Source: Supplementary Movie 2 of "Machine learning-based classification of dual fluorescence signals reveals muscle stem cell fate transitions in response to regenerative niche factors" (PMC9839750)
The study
The authors isolate muscle stem cells from the hind limbs of Pax7-eGFP mice, seed them at about one cell per laminin-coated hydrogel microwell (about 12 kPa, 300 µm diameter), and follow single clones live to test what the niche factors prostaglandin E2 (PGE2) and Oncostatin M do to them.

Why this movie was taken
It illustrates the tracking of one clone in a microwell. The large circular outline is the microwell edge. The file has no treatment label; the text cites it where the PGE2 condition is compared with control, so PGE2 is likely but not certain. The view is a single brightfield-like panel. In the experiments, eGFP reports Pax7 (stemness) and lentiviral mCherry reports myogenin promoter activity (commitment); whether either is overlaid here is unsure. Brightfield was acquired every 5 min and fluorescence every 20 min for up to 72 h; the interval between movie frames is not stated. No clock or scale bar is visible in the frames supplied, and the last frame is black.

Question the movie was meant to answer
How do a single muscle stem cell and any progeny behave over time in the microwell?

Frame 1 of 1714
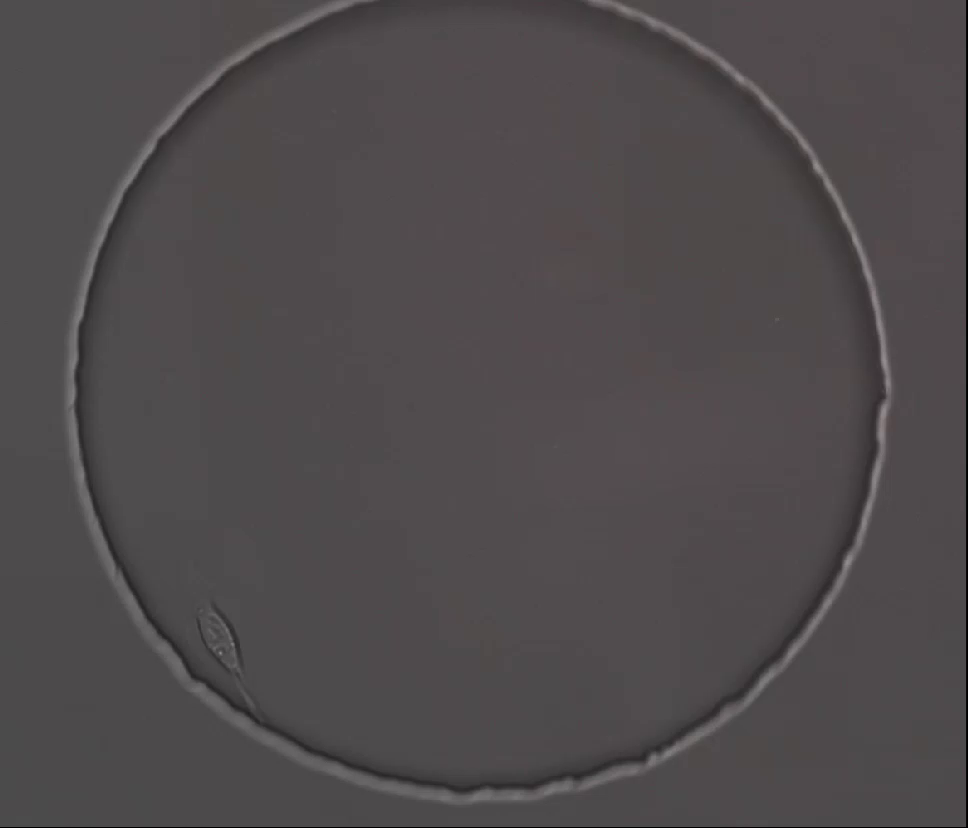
A single muscle stem cell has the well to itself, already attached to the laminin-coated hydrogel and polarised. Its body is a spindle about 25 µm long, scaled to the 300 µm well, with a thin process reaching to the well edge and a fainter extension at the opposite end. That shape suggests an activated, probably migratory cell, since freshly isolated, quiescent muscle stem cells are usually small and round. The thin process could be a retracting tail or an exploratory protrusion; one frame cannot give its direction of travel.

In muscle, these Pax7-expressing cells sit quiescent between the fibre and its basal lamina. Injury activates them to migrate and divide, and their daughters either renew the pool or switch on myogenin, commit and fuse. Here laminin offers integrin ligands and the roughly 12 kPa gel approximates muscle stiffness, while the wall confines one cell's descendants so a lineage can be followed. In other work, PGE2 signals through the EP4 receptor to promote expansion, whereas Oncostatin M favours quiescence. The experiment asks how such signals alter division, survival and commitment. No reporter signal is evident on this cell, so its Pax7 and myogenin status cannot be read from this frame.

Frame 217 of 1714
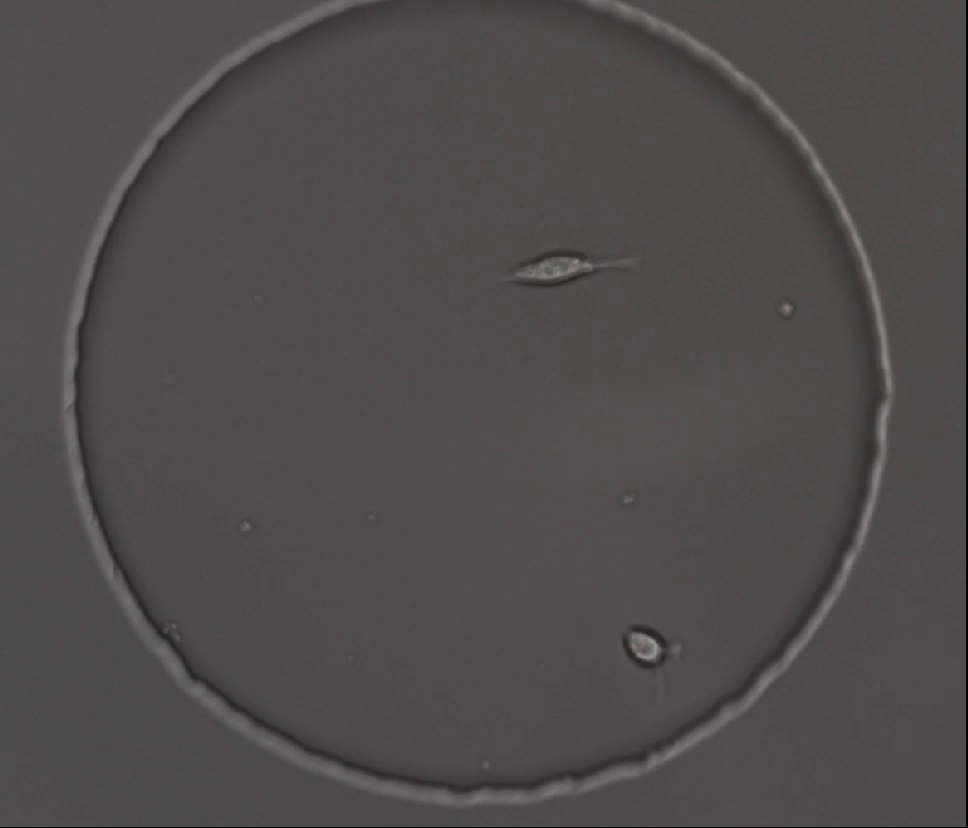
The stem cell has crossed the well and divided, giving a two-cell clone. It first left the edge, so its early thin process was probably a trailing tail, and toured the upper half of the well while shifting from spindle to compact. It still travelled when rounded with a process attached, so rounding alone does not mark mitosis. Only when it lost its processes and stayed a smooth ball near the well centre did it split, in place, into two small, touching, round cells. That was about 165 frames in, roughly 7 hours if movie frames are 2.5 minutes apart.

The daughters parted within some 15 frames and are now roughly 140 µm apart, one spindle-shaped and the other compact, so both regained motility soon after dividing. That difference may be a moment in each cell's shape cycle rather than a fate difference.

An eGFP overlay is evidently included intermittently: Pax7 signal was clear in the rounded mother and is faint in the spread daughter. Rounding concentrates fluorescence, so this does not show Pax7 loss. No clear myogenin signal has appeared.

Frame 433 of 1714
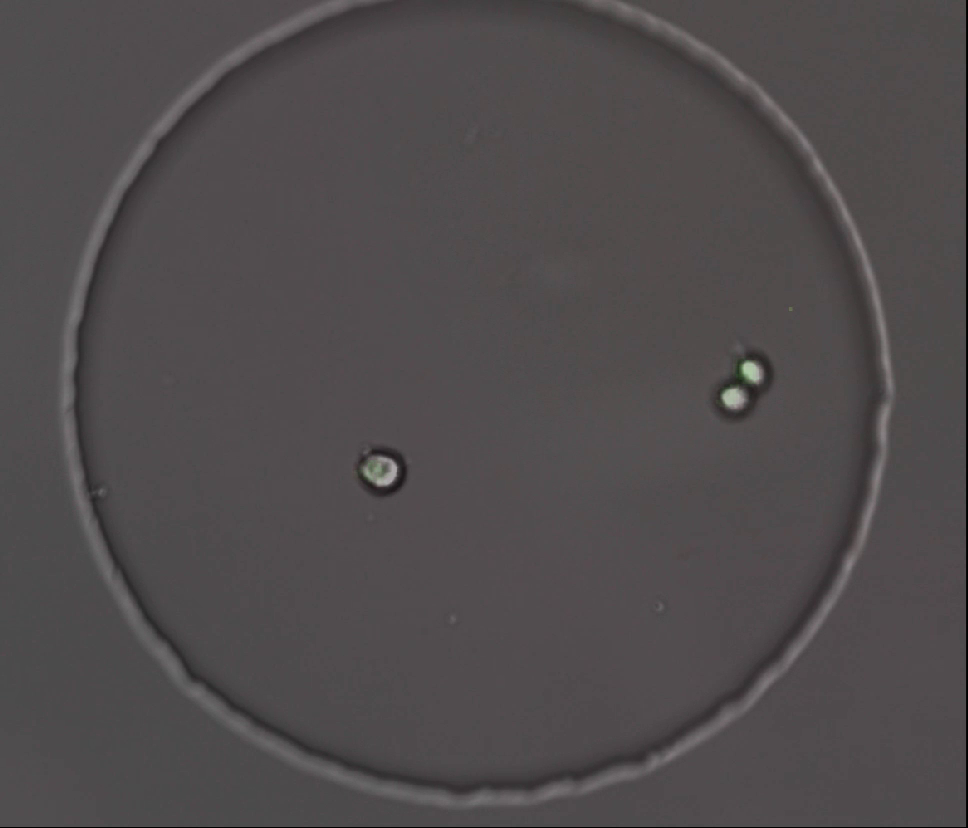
One of the two sisters has just divided, making this a three-cell clone. Two small, round cells touch, about 12 µm centre to centre, close to where a single spread cell sat shortly before. The other sister is still one cell, so the second round of division is not fully synchronous. It is rounded too, but it may be either nearing mitosis or simply between migratory steps.

Before this, both sisters roamed most of the well, repeatedly switching between extended, process-bearing and compact forms. That supports reading their earlier shape difference as a passing phase of movement rather than a fate difference. Integrin-laminin adhesions probably assemble and release in these cycles.

Pax7-eGFP is visible in all three cells and bright in both new daughters, with no clear myogenin signal. Rounding concentrates eGFP, and daughters inherit existing protein, so their similar brightness does not yet establish symmetric self-renewal.

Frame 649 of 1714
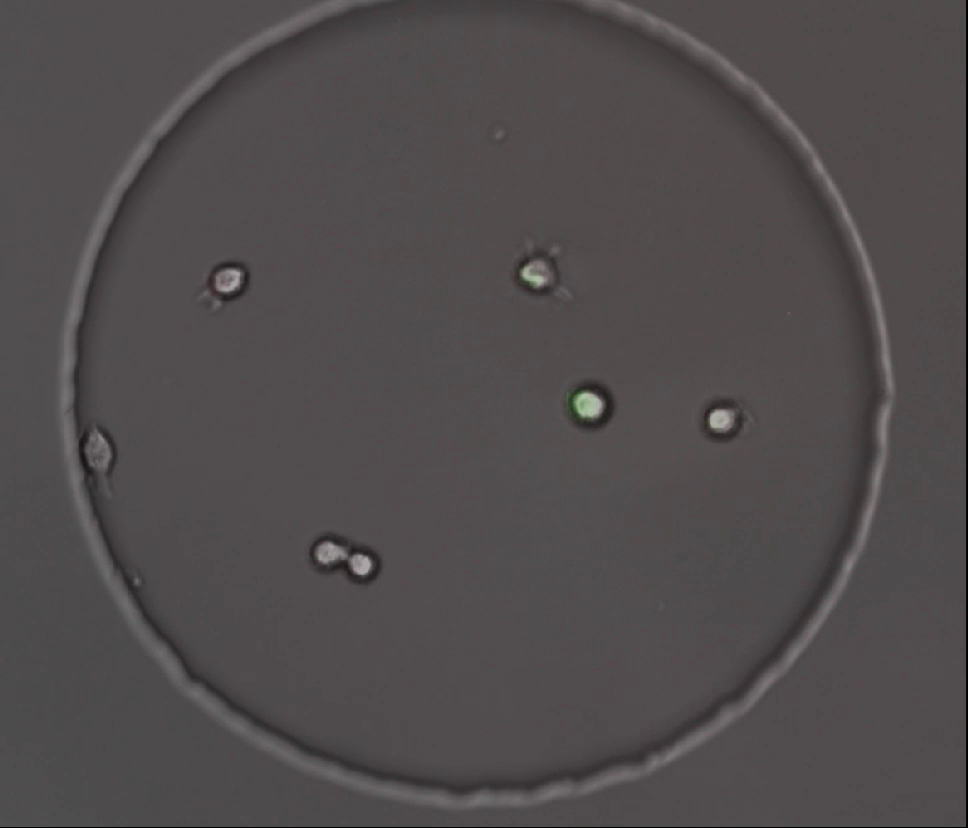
The clone is expanding by a third round of division, rising from four cells to seven. The rounded sister in the last note was indeed nearing mitosis: it split almost in place, making four cells. Those four then roamed the well until two divided almost together, one at the upper-left edge and one near the centre, about 190 frames after the first division of the previous round. A third rounded up at lower left and split some 25 frames later, leaving the small, touching pair seen now. Each mother rounded up in place first, so all three parents can be followed. The large, round cell near the well centre is the fourth cell, still undivided and probably approaching mitosis.

This loose synchrony probably reflects cell cycles of similar length inherited from a common ancestor, and no death is evident. Daughters separate quickly, with no sign of fusion.

Pax7-eGFP has become uneven: strong in the large round cell, patchy in one neighbour, and weak or undetectable elsewhere, including the rounded new pair. Rounding alone therefore cannot explain brightness. Dilution, reduced Pax7 expression or movement between channels could. Myogenin signal is still not clear, so commitment is unproven.

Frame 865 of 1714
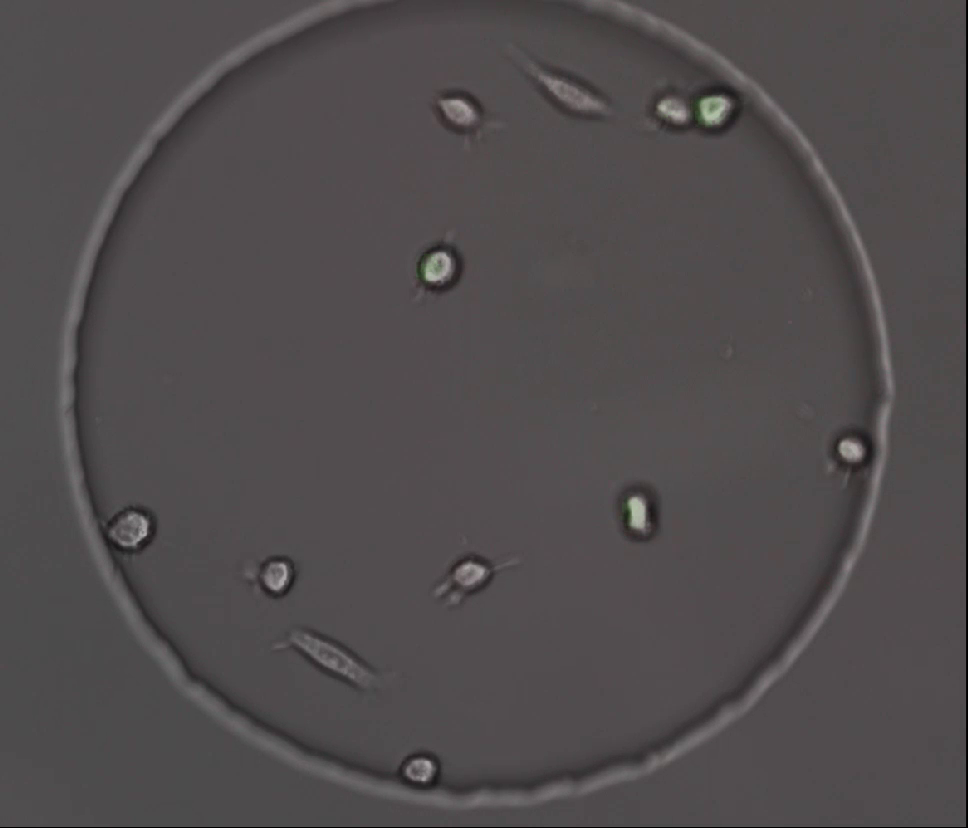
The clone has completed its third round of division and is well into a fourth, going from seven cells to eight and now to about twelve. The large round cell was indeed nearing mitosis: two cells soon replaced it, making eight. The count then held at eight while the cells crawled and changed shape, probably growing and copying DNA for the next mitosis. Several then divided close together, one pair still joined by a thin bridge, probably a late cytokinetic link. Clustered divisions after a pause suggest that cousins still share similar cycle lengths. The compact, oblong cell with a bar-like bright centre may be the next to divide. No death is evident, and cells that touched later separated without fusing.

Pax7-eGFP remains strong in a few compact cells and weak or undetectable in others, including both elongated ones. Shape, dilution and fast movement between channels still confound this, so it does not establish divergent fates. No cell shows a distinct myogenin signal, so proliferation continues without demonstrated commitment.

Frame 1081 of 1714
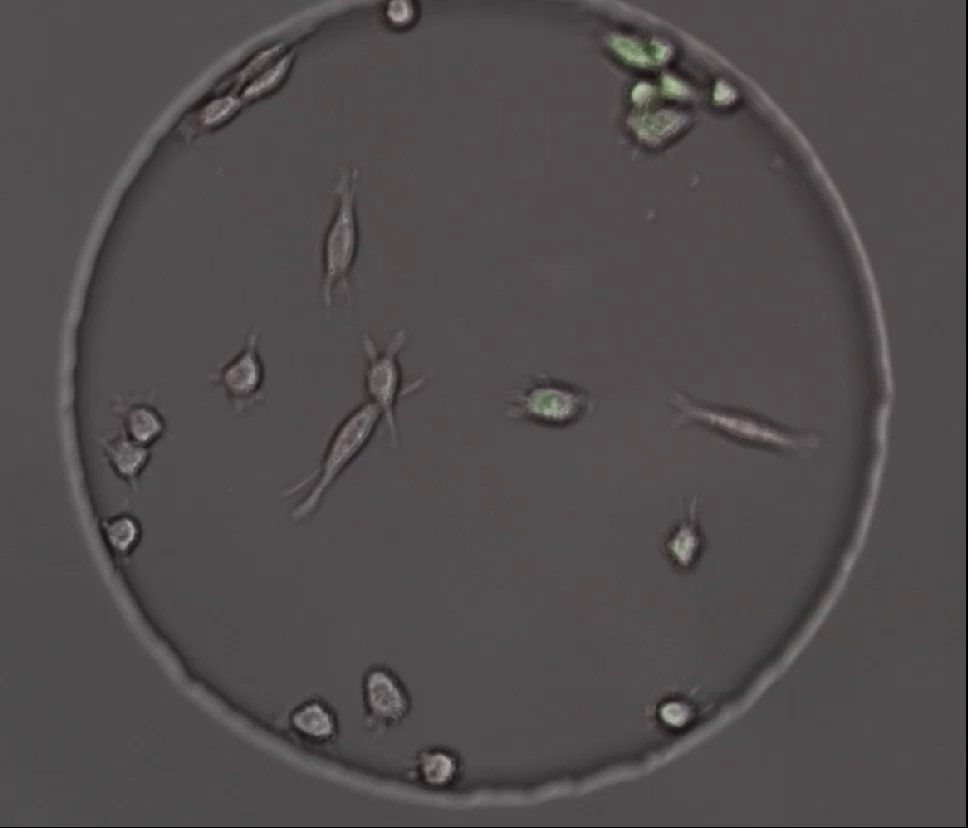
The clone finished its fourth round of division, going from twelve cells to sixteen, and is now partway through a fifth, at about 23. The count held at sixteen while cells spread, crawled and regrouped. Several tight pairs of small, round cells then appeared close together, and the count has barely changed since, so roughly half the cousins probably still have to divide. The first gap between rounds was the longest, about 260 frames, and later ones have been nearer 200, with no sign of cycle exit so far and no loss evident. In fibre culture, too, satellite cells took longer between their first and second divisions than between the second and third, about 10 against 8 hours (PMC3157006).

Two fresh pairs and their two neighbours have probably gathered into a six-cell cluster at the well edge. Each keeps its own outline, so this is contact, not demonstrated fusion.

Pax7-eGFP is clear in this cluster and a few nearby cells, even spread ones, but weak or absent across the well. That could mean a Pax7-high subclone, but positive cells have recently lain mostly on this side, so uneven illumination is possible. Faint tints in some elongated cells do not establish myogenin activity.

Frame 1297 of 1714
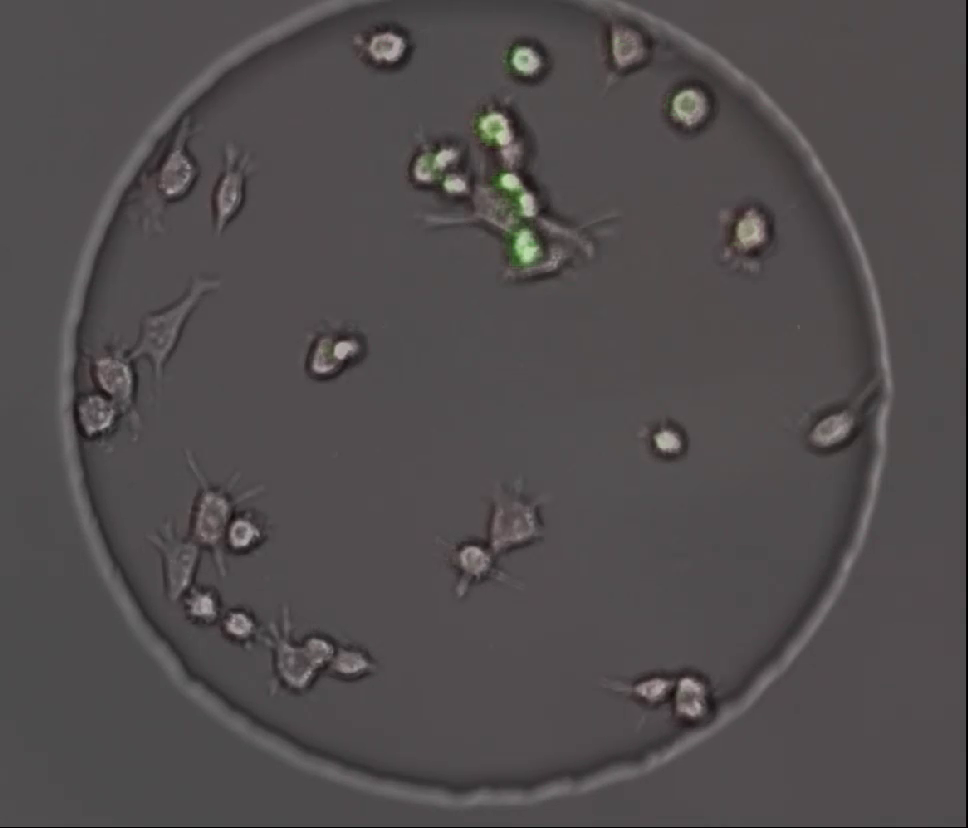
The clone has probably completed its fifth round of division, rising from about 23 cells to roughly 30, and has begun a sixth. The count held near 30 while cells kept crawling and regrouping. Then a large, smooth, round cell near the lower right wall pinched through a thin bridge into two, and a similar rounded cell along the bottom was replaced by a touching pair soon after. The clone now stands near 35, though overlap makes that approximate. Small, compact cells have also crowded together above the well centre, some paired like new daughters. Gathering alone could look similar, and a few very small, bright bodies could instead be stressed cells. No death is certain.

The earlier six-cell cluster broke up, supporting transient contact rather than fusion, and the new one still contains distinct cells.

Pax7-eGFP is strong in several compact cells of this cluster yet weak in spread neighbours touching them. That weakens uneven illumination as the sole explanation, and heterogeneous Pax7 levels become more plausible. Rounding still concentrates eGFP, and signal offset from some bodies suggests movement between channels. Faint tints elsewhere resemble the background, so myogenin activation remains undemonstrated.

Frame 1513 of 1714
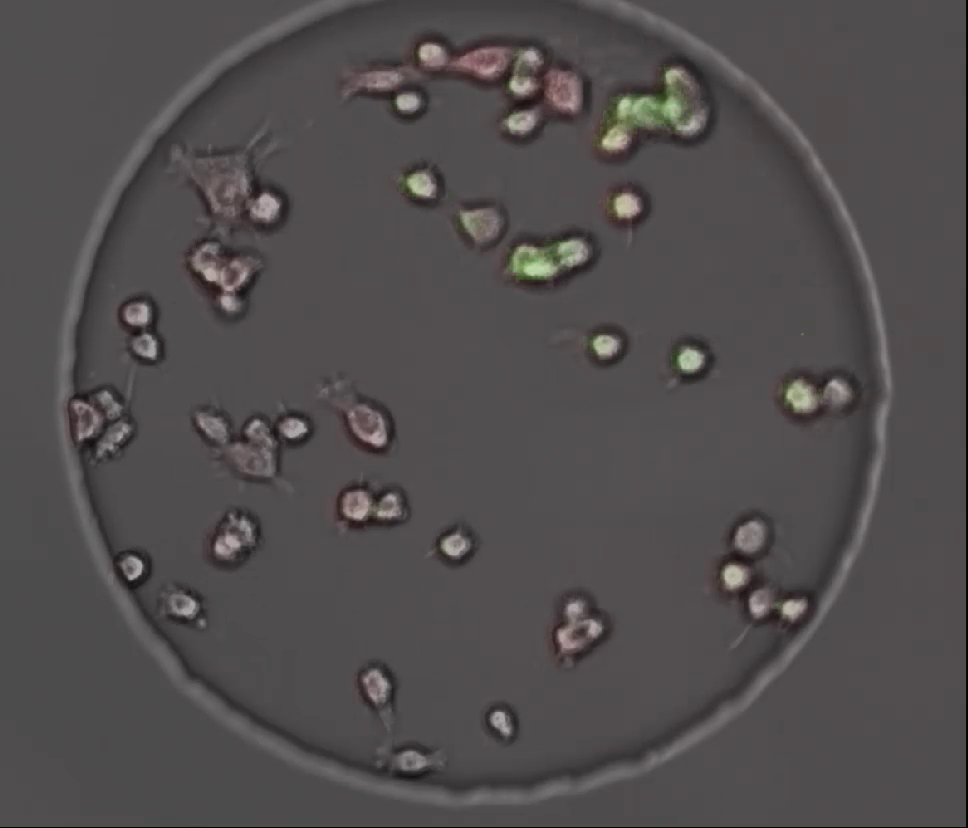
The clone has gone well into its sixth round of division, rising from about 35 cells to roughly 50-55, with overlap limiting the count. The rise was spread through the interval, passing about 45 near its middle, as touching round pairs and two-lobed cells appeared across the well. A full round would give 64, so some cousins may be slower, paused or leaving the cycle. The crowd of small, bright bodies dispersed without obvious debris, favouring new daughters over dying cells.

A few spread or spindle-shaped cells near the upper edge now carry a warm signal clearly stronger than their neighbours or the background. It did not begin in this frame: a long cell spread against the right wall showed it about 145 frames (6 hours) earlier, and cells of this kind have grown more numerous since. If mCherry is overlaid, this is the best candidate yet for myogenin activation, and so for commitment within a still-proliferating clone. The touching cells keep separate outlines, so fusion is not shown.

Pax7-eGFP stays strongest in the upper-right half despite continual mixing. The overlay background has also been brighter on that side at times, so uneven illumination probably adds to real cell-to-cell differences.

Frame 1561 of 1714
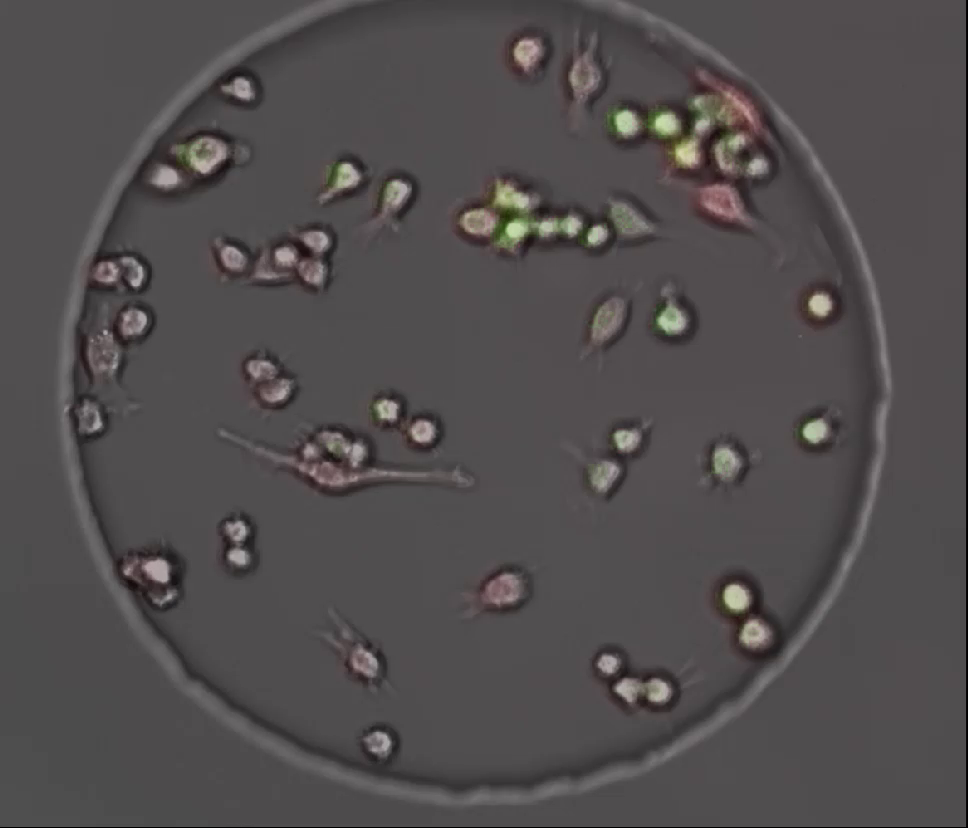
The clone is completing, or close to completing, its sixth round of division: about 60 cells are now distinguishable, against the 64 expected if every cousin divides. The small, round bodies lined up in the upper-middle cluster, like several pairs elsewhere, are probably recent daughters. The shortfall in the last count therefore looks more like desynchronised cycles than widespread exit, and no death is evident.

The strong warm signal stayed with spread cells as they moved along the upper edge to the right. Two now sit beside compact, Pax7-bright cells, an opposite reporter pattern that uneven illumination alone cannot produce. If this signal is mCherry, it supports myogenin activation, and thus commitment, in a minority while relatives keep Pax7 and divide.

One cell left of centre has stretched to about 90 µm and shifted little while others roamed. It may be differentiating, but its warm signal is faint, and the round cells touching it keep their outlines, so fusion is not shown.

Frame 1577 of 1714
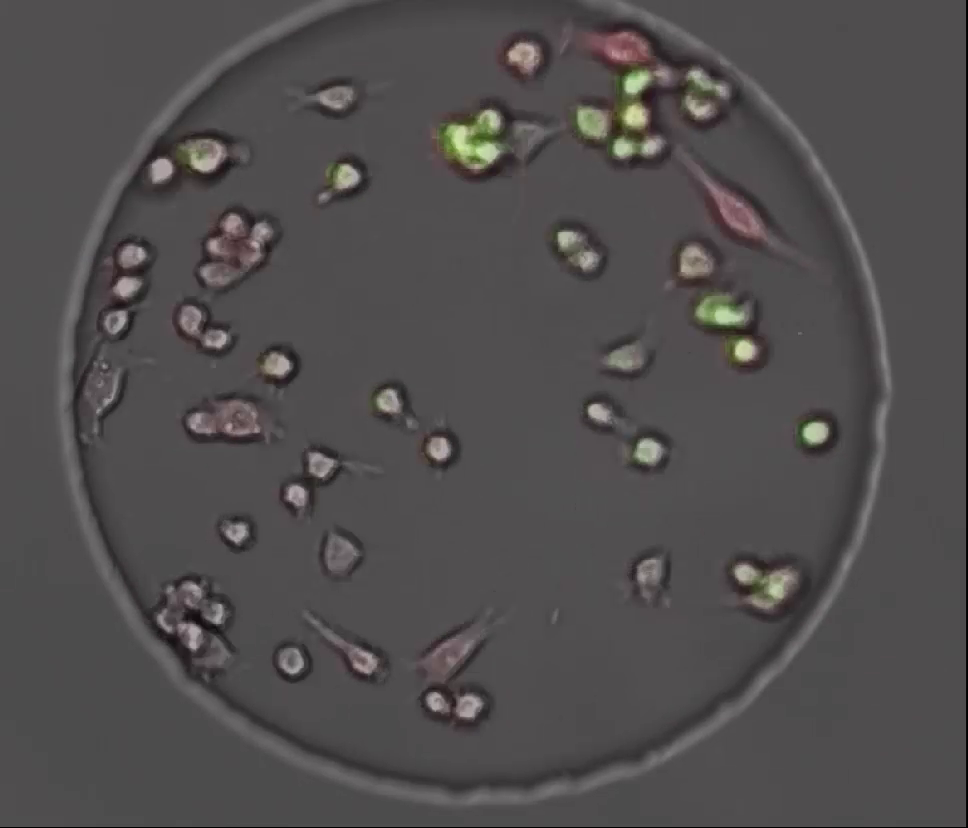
The clone is near the end of its sixth round of division, and its count holds near 60-65 while cells mix. One large, round cell right of centre touched a smaller neighbour and was soon replaced by two, leaving a trio, so it probably divided. The likely same trio is now Pax7-bright, consistent with continued cycling by Pax7-expressing cells. The enlarged cluster at the lower-left edge mostly gathered existing neighbours rather than forming by division.

The roughly 90 µm cell shed its round companions, briefly reached toward spread cells at the left wall, then apparently shortened to about 25 µm. I was wrong to read its length as possible differentiation; it was probably a reversible migratory shape, and those contacts were not fusion.

Two spread cells still carry the strong warm signal: one stayed a spindle beside the upper-right edge, and the other probably moved up beside Pax7-bright cells. If this is mCherry, persistence favours a stable myogenin-positive minority, though mCherry can outlast promoter activity.

